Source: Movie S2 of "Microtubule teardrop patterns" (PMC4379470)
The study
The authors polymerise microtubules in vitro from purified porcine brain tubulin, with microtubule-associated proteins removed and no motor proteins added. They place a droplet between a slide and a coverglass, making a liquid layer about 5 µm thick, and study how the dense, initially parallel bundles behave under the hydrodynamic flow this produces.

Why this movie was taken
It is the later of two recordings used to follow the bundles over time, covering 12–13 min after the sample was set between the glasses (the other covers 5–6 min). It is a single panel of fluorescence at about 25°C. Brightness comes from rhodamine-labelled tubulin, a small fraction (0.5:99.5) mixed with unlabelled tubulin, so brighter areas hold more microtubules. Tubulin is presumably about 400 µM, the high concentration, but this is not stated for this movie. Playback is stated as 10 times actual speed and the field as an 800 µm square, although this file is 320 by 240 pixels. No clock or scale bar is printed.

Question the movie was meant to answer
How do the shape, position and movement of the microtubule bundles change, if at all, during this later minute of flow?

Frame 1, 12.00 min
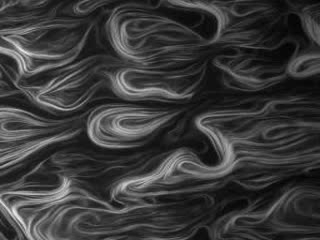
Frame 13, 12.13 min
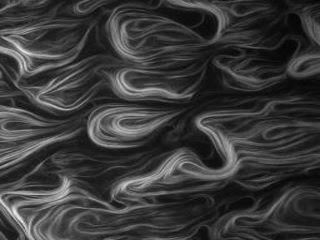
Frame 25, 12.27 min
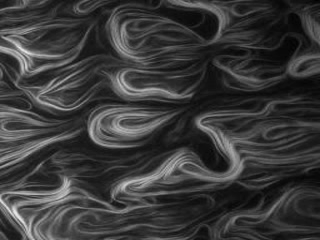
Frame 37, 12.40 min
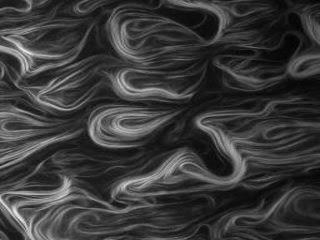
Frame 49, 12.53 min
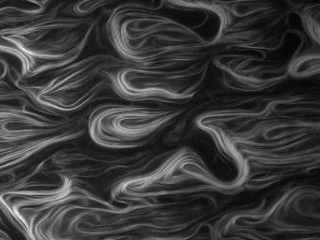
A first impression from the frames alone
Lengthening is unequal: the lower limb thins and dims while the upper limb stays thick and layered. Seen: the lower limb changes from a broad multi-strand band to a narrow, dimmer one as the bend's path nearly doubles, while the upper limb remains wide and bright. Established: microtubules are nearly inextensible, so a uniform stretch is excluded. Inference: filaments slide apart mainly in the lower limb, or the upper limb is fed with slack or recruited strands while the lower one is not. The asymmetry can separate sliding from feeding, which lengthening alone cannot.

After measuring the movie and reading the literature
A stretching microtubule band thins in one arm
In one S-shaped band of microtubules pulled by slow flow to about 1.8 times its length, the lower arm lost about half its brightness per length and shrank to a narrow neck while the upper arm barely changed, but whether filaments slid, broke away or were fed in could not be told apart for certain.

Two results limit the claim. The unequal thinning is found in one band; the one comparable band, in Movie S1, does not repeat it (0 of 1: upper arm -22 to -25%, lower arm -15 to -24%). And the proposed brightness-times-length test, run 24 ways, cannot separate sliding from feeding: the lower arm's total ranges from -22% to +68% depending on where the arms are divided, and the whole path gains 18-32%.

What is seen is firm. In this motor-free preparation a band forms an S between a sharp upper corner and an inner hairpin. Flow carries the bend down and right about 30 px while the ends move 1-3 px. With the field restored to the printed square, the path grows from 292 to 522 um. The lower arm loses 49% of its fluorescence per length and narrows from 39 to 18 um; the upper arm loses 8% and keeps its width. The lower arm loses more in 24 of 24 variants. The thinnest part is a neck at the bottom turn, so the thinning is local rather than spread along the lower arm. Static bands measured the same way change by 5% or less, and the neck narrows as it dims, which argues against defocus.

The cause is untested. Microtubules cannot stretch several-fold (established), yet optical flow gives local stretch near 3 at the bend, so material must rearrange. With the arms divided at the rightmost point, the lower total is nearly constant as the arm doubles in length (84.1k to 82.3k), as expected if short overlapping filaments slide apart; I give that 0.5. Feeding is also present in some form: the upper total rises 50% and side strands gather on the outer face, although bend material also crosses the boundary. Breaking contributes perhaps: outer strands appear to part from a loose tuft between frames 61 and 76, in one place and by eye. Tracked segments do not conserve brightness, which counts against a clean account of any kind.

The paper reports pinned bundles, bending and breaking in gaps, and draws staggered filaments, but I found no measurement of thinning of this bend. Nearest opened work, PMC11268426, shows bundles lengthening and narrowing by sliding under kinesin-14. What remains is one passive, flow-driven example of one-sided thinning. Bleach stripes or sparse tracers would settle it.

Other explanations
1. Feeding or recruitment keeps the upper limb dense: total +50% in the upper limb (77.1k to 115.4k) and +23% overall (161.1k to 197.6k). For: side strands bunch on the right face. Against a simple version: bend material crosses the geometric boundary. Contributor likely; main cause of the asymmetry 0.25.
2. Strands break or peel off: for, faint outer strands below the bend at frame 61 look separated from a loose tuft on the right by frames 71-76 (by eye), and a fan segment near the hairpin loses about 42% (16.3k to 9.5k). Against: the lower total does not fall from frame 61 to 91 (79.8k to 82.3k). 0.2; no free filament end is resolved, and the tuft is one place in one band.
3. Lower limb leaves focus: 0.03; it gets narrower, not wider, as it dims, and the layer is ~5 um with a 10X/0.40 lens among those listed.
4. Bleaching, exposure, compression: 0.02; static controls change by 5% or less.

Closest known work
PMC4379470 (source, opened): same movie; pinned bundles carried by flow, bending, breaking. Differs: no unequal thinning and no brightness measurement. PMC11268426 (passages opened): nearest for mechanism; bundles lengthen and narrow, with sliding or telescoping shown by bleach stripes and tracers, but driven by kinesin-14. What is left as new: local, one-sided thinning in a motor-free band stretched by flow, in one band. PMC8264947 (passages opened): depletion-bundled networks; no stretching of a passive band in those passages. PMC9730755, PMC13308056: search abstracts only.

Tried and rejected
Mass comparison of limbs: run 24 ways and rejected as a discriminator because totals depend on the split. Optical-flow material segments: masses do not close (segment 45-60 gains 64%, 60-80 loses 37%, 80-100 loses 42% above threshold 80), since lengthwise sliding leaves little trace in smooth strands. Constant bright-pixel total: kept only as weak evidence because thresholding is biased. Uncorrected pixels: file is 320 by 240 for a square field, so lengths were redone with rows stretched; conclusions unchanged in S2. Movie S1 as support for asymmetry: came out against. Defocus, bleaching and drift: rejected by controls. Bleach stripes or sparse tracers: not possible in these files.

